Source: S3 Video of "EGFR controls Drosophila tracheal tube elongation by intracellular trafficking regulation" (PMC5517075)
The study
The authors change EGFR activity in the embryonic tracheal (respiratory) tubes and examine tube size and two proteins already known to affect tube length: Crumbs (Crb), an apical membrane protein, and Serpentine (Serp), a chitin-modifying protein secreted into the tube lumen.

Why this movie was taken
It is part of the basic description of the two proteins in live tracheal cells, with no change to EGFR. A stage 14 embryo is seen from the side. Serp-CBD-GFP is expressed in the tracheal cells with btlGal4 (green; it labels Serp inside cells and in the lumen, the broad green band). Crb is tagged with Cherry at its own gene (red). Yellow means both signals overlap in the image. One panel, a single confocal plane imaged continuously for 3.5 min (212 frames, so about 1 s per frame, calculated); 63x oil objective, 2.5 zoom. No clock or scale bar is printed.

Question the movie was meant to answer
Where are Serp and Crb in living tracheal cells, how do their positions relate to each other, and does either change over a few minutes?

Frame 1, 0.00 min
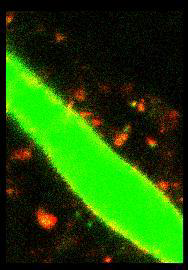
The embryonic trachea is an epithelial tube whose cells point their apical membranes inward, and at stage 14 its main trunk is still enlarging to its final size. The cells set that size partly through two proteins delivered by secretion. Crb sits in the apical membrane and promotes its growth. Serp enters the lumen and modifies the chitin matrix, which restrains elongation. From other work, both proteins are also taken back up by endocytosis and can be recycled, so the amount at the surface depends on continuous traffic. This unperturbed recording asks whether the two proteins share compartments, and whether those compartments move or change within minutes.

At this moment the cells have already secreted abundant Serp-CBD-GFP, which fills the lumen so intensely that finer matrix structure is lost. Crb-Cherry lines both edges of the lumen in patches, as expected for apical membrane, although glare from the lumen exaggerates its overlap with Serp. In the surrounding cytoplasm, Crb also occupies many separate bodies, some right beside the apical surface. A few of these abut or partly overlap small Serp spots, while other Serp spots carry little Crb. These are probably secretory or endosomal carriers; one still image cannot give their direction of travel. The largest Crb-rich body could be a cluster of vesicles or a larger endosome.

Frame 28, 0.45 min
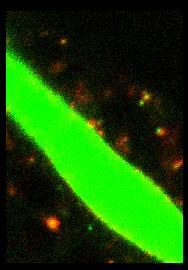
The tracheal cells are rearranging their Crb and Serp carriers within seconds, while the secreted Serp pool and the tube outline hold steady. Several compartments keep Serp and Crb side by side as they shift. One pair farther from the lumen stays adjacent before regrouping into a more overlapping cluster, and another changes orientation, drops from view briefly and reappears. This suggests joined or tethered domains, such as parts of one sorting endosome, more than chance overlap, though neighbouring vesicles remain possible.

Near the apical surface, a Crb-rich body loses the small Serp spot at its tip. A Serp-containing spot then appears farther from the lumen, possibly after separating from it, but either could have crossed the focal plane. On the opposite side, a Serp spot with little Crb persists, so not all carriers are shared. The large Crb body there stays together but becomes more compact, favouring one coherent compartment. General Crb dimming is probably partly bleaching, so it does not show net loss from the apical membrane.

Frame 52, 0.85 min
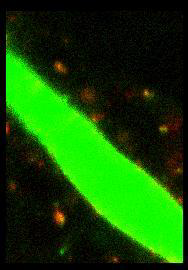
A Serp carrier with little detectable Crb switches from near-pause to rapid travel, the clearest sign so far of directed transport. It lingers beside the lumen, stretches along its path, then moves away from the apical surface between about 0.65 and 0.71 min, covering roughly a quarter of the tube's width before slowing. This pause-and-run pattern suggests a motor pulling a vesicle along microtubules. A streak links start and finish at 0.66-0.68 min, so this is probably the same material, but a faint mixed spot stays behind for a few seconds: perhaps only the Serp-rich part left. Movement away from the lumen fits endocytic retrieval, though nothing here shows it forming at the apical membrane.

Across the lumen, a Serp spot separates from a Crb-containing partner, dims, and ends as one mixed spot, so association looks reversible, through tethering and refusion or simply crossing paths. Some Crb bodies near the apical surface elongate or appear double, then become compact, perhaps by fusion or by rotating in focus. The large Crb body persists with only slight displacement, behaving as a slower endosome-like compartment. The luminal Serp pool remains steady.

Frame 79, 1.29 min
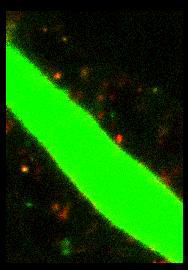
The cells appear to pass Serp from one compartment to another while Crb stays behind. At 0.86-0.90 min a Serp-rich tip grows from the large Crb body toward the Serp compartment nearby; at 0.91 min, under the authors' arrow, it bridges the two; by 0.93 min it has let go of the Crb body and belongs to the Serp compartment, which then branches and doubles almost in place. A tubule sorting Serp away from Crb would do this, though aligned vesicles could look alike. The large Crb body also opens, weakening my earlier reading of one coherent body: a smaller Crb body lies beside it by 0.93 min, a short extension points toward the lumen by 1.05 min, and two dimmer, unequal lobes remain at the end.

Across the lumen, a mixed carrier draws out into a thin streak at 1.00 min, either tubulating or blurred by fast motion. A Serp spot also sits on the apical edge from about 0.86 to 1.05 min, then fades without visibly leaving; it could be delivery, uptake or a vesicle held there.

Between 1.14 and 1.26 min, Crb marks along the lumen vanish, with a Crb band that had crossed it, while the lumen's narrow end widens by about a sixth. The section probably moved from near the tube's surface toward its middle. The bright Crb bodies then appearing beside the apical membrane therefore need not be newly internalised.

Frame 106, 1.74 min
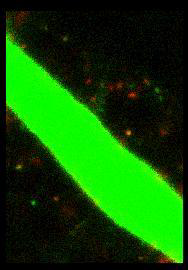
The Crb body beside the apical membrane appears to divide, sending part of its Crb deeper into the cell. It stays at the lumen until 1.44 min, stretches away from the apical surface from about 1.48 min, and a Crb carrier breaks free by 1.54 min, running fast until about 1.59 min and then slowing. A small Serp spot was already deeper in the cell; once the carrier draws alongside, at about 1.56 min, both move on together past a dark rounded area, probably the nucleus. Serp and Crb can therefore travel side by side without having left the apical region together, in tethered vesicles or along one track. The smaller body left behind looks more mixed with Serp, as expected if an endosome exports Crb into a tubule, though its Serp share seemed to rise before the split and Cherry bleaching could contribute. Because the two parts stay joined for several frames, a second vesicle passing through focus is a less likely explanation, but not excluded.

Further along the same side, a Crb body becomes more mixed, gains a Serp neighbour, then fades from the plane. Across the lumen, the loosened Crb lobes and the branched Serp compartment also fade, perhaps by dispersal or focus, while a separate Serp spot persists. The luminal Serp pool shows no visible change.

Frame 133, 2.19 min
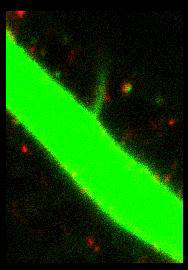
A compartment beside the apical membrane, followed by the authors' arrows, gathers Crb, extends along the membrane and appears to leave a small piece there. The small mixed body persists while Crb material collects next to it, and by 1.93-1.96 min a strong Crb body touches its lumen-facing side. A Crb-rich arm then grows from the pair along the apical surface (1.97-2.04 min). As the arm fades, the pair draws into one compact mixed body by 2.07 min, and a faint mixed spot lies on the apical surface just beyond it, fading after 2.12 min. An endosome sending a tubule to return cargo to the membrane would fit, but fusion is not seen and a second vesicle or a focal change remains possible. The compact body has largely left the plane by 2.19 min.

Deeper in the cell, a separate compartment resolves into a rounded body with Serp concentrated on one side of Crb, supporting distinct domains within one sorting endosome, though clustered vesicles remain possible.

A narrow Serp-filled process joining the main lumen sharpens from earlier haze, with Crb along part of its side. It is probably an existing side-branch lumen entering focus, since tube growth would not take seconds. That focal shift may also explain bright Crb bodies appearing elsewhere, and suggests that part of the earlier Crb dimming was loss of focus as well as bleaching.

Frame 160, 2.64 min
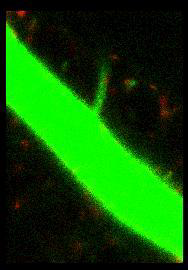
Crb shuttles between the deeper cytoplasm and the apical surface within seconds, while Serp and Crb elsewhere keep distinct domains of one compartment. Across the lumen from the side branch, a paired Crb body connects by 2.26 min, through a thin string, with a mixed spot near the lumen. The string shortens and its Crb gathers against the apical surface by 2.31 min, stays there while its outer end stretches inward (2.34-2.37 min), then pulls away, compact at 2.44 min, and fades by 2.50 min. A tubule carrying Crb to the apical membrane and back would fit; whether any Crb was delivered or taken up cannot be told, and focal passage could contribute.

In the deeper mixed body, Serp stays on one side and Crb on the other, and by 2.64 min the two look more drawn apart. Such prolonged pairing favours a sorting endosome or tightly tethered vesicles over a chance crossing, though no separation is complete. Mixed and Crb-rich material also lengthens around the probable nucleus.

A Serp spot with little Crb, at first touching the lumen edge, drifts slowly away from it and dims, perhaps retrieved Serp. The side-branch lumen does not lengthen, supporting a pre-existing branch.

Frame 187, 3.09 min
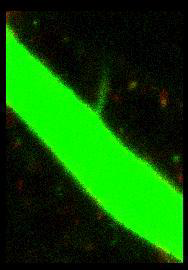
The cells hold Crb and Serp in linked compartments whose parts separate and regroup within seconds. Beside the probable nucleus, an elongated Crb body becomes compact, then resolves by 2.94 min into a Crb-rich part and a mixed Crb/Serp part with a gap between them. Both fade at 3.02 min, yet by 3.09 min they lie end to end again. An endosome stretching a tubule and recoiling would fit, as would tethered vesicles tilting through focus; either way, this is not lasting fission.

The deeper two-domain body likewise does not complete the separation suggested at 2.64 min: it smears, then becomes compact and mixed, and merely changes shape afterwards.

On the same side near the lumen, a faint mixed compartment elongates and is replaced by a rounder spot with Serp but little Crb by 3.02 min, possibly Serp sorted away from Crb, although Cherry bleaching or a different vesicle could explain this. Across the lumen, a Crb body brightens against the apical surface, then fades without visible delivery. The luminal Serp pool stays steady.

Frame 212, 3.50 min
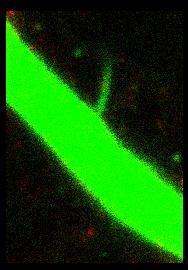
The linked compartments beside the probable nucleus part once more, and this time they do not visibly rejoin. The mixed part stretches away from its Crb-rich neighbour at 3.12-3.14 min, a gap lies between them by 3.17 min, and the mixed part then persists alone for at least 15 s while the Crb part fades. This could be completed fission, but the section shifts at the same moment: by 3.22 min the side-branch lumen sharpens, haze spreads beside the trunk, and a Serp-rich spot appears over the area taken for nucleus. Compartments appearing then need not be new, and the Crb part may simply have left focus. Near the apical surface, another Serp spot with little Crb persists across the whole interval.

Across the lumen, diffuse Crb gathers into a bright body by 3.40 min, with little visible Serp. At 3.48 min it is drawn out toward the lumen, and by 3.50 min a compact Crb body lies about a fifth of the tube's width closer to the apical surface. The elongated step favours rapid transport toward the membrane, though no delivery is seen and refocusing could contribute. Crb patches along that side stay put, fitting a more stable apical pool.

My earlier "steady" luminal Serp needs a caveat: that signal is saturated, so modest secretion or uptake would not show.

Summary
Tracheal cells deliver Crb to the apical membrane and secrete Serp into the lumen. In other work, luminal Serp is recycled through the cells (PMC4302886), and Crb is endocytosed and returned through Rab11 or retromer (PMC6333334). At 0.00 min, Serp fills the lumen, Crb lines it, and cytoplasmic bodies carry Crb, Serp or both. These bodies rearrange within seconds. A Serp carrier runs away from the lumen (0.65-0.71 min), and a Serp-rich process then appears to leave a large Crb body and join a Serp compartment (0.86-0.93 min). A Crb carrier leaves a body beside the apical membrane (by 1.54 min) and travels on beside a Serp spot already deeper in the cell. Another such body extends a Crb arm along the membrane (1.97-2.04 min), and Crb elsewhere gathers at the apical surface through a thin string and leaves again (2.26-2.44 min). Linked parts separate, rejoin and separate once more (2.94-3.17 min).

I called the tube outline steady early on, but between 1.14 and 2.19 min one end of the lumen widens by nearly a third, a Crb band crossing the lumen disappears, and a side branch comes into view. That is too fast for growth, so the optical section probably shifted. Together with bleaching, this could explain why Crb bodies and apical patches become sparser; in the authors' companion recording (S2), bright Crb-Cherry also falls by about half in two minutes while its partner label barely changes. Fusion with, or uptake from, the membrane was never clearly seen.

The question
The movie answers it partly. It clearly shows Serp mainly in the lumen, Crb along the apical edge (best at 0.00 min), and both in intracellular compartments. Their overlap there is partial: some bodies are mixed, some hold the proteins side by side (0.00, 2.19 and 2.64 min), and others carry mostly one, such as the Serp spots at 0.85, 1.74 and 3.50 min. Overlap at the lumen edge is unreliable because of glare. The Serp signal is also an expressed reporter carrying Serp's chitin-binding domain, so natural Serp could differ in amount.

Carrier positions and associations change within seconds, but the main arrangement persists. Net change in either pool is unresolved: luminal Serp is saturated, Cherry probably bleaches, and focus drifts. Compartment identity and the overall balance of traffic to and from the membrane also remain unknown.

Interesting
1. Serp and Crb stay side by side in one compartment (about 2.19-2.64 min), then become compact and mixed. This could be a sorting endosome with separate domains. I am moderately confident of the pairing, less of a shared membrane. Rab5, Rab4, Rab11 or retromer markers, with super-resolution or correlative electron microscopy, could test it.

2. Serp appears to be moved and sorted apart from Crb: a carrier with little Crb runs from the lumen (0.65-0.71 min), then a Serp process bridges from a Crb body to a Serp compartment (0.86-0.93 min). My confidence is moderate for directed movement, lower for transfer, and low for retrieval from the lumen. Faster volume imaging with microtubule disruption would test transport; photoconverting luminal Serp would test retrieval.

3. Crb compartments repeatedly extend, part or regroup, several beside the apical surface (1.48-1.54, 1.97-2.11, 2.26-2.44, 2.94-3.17 min). Endosomes may use tubules to exchange Crb with the membrane, but tethered vesicles tilting through focus would look similar, so my confidence is low to moderate. Fast three-dimensional imaging with a membrane marker, with and without retromer function, could separate these.

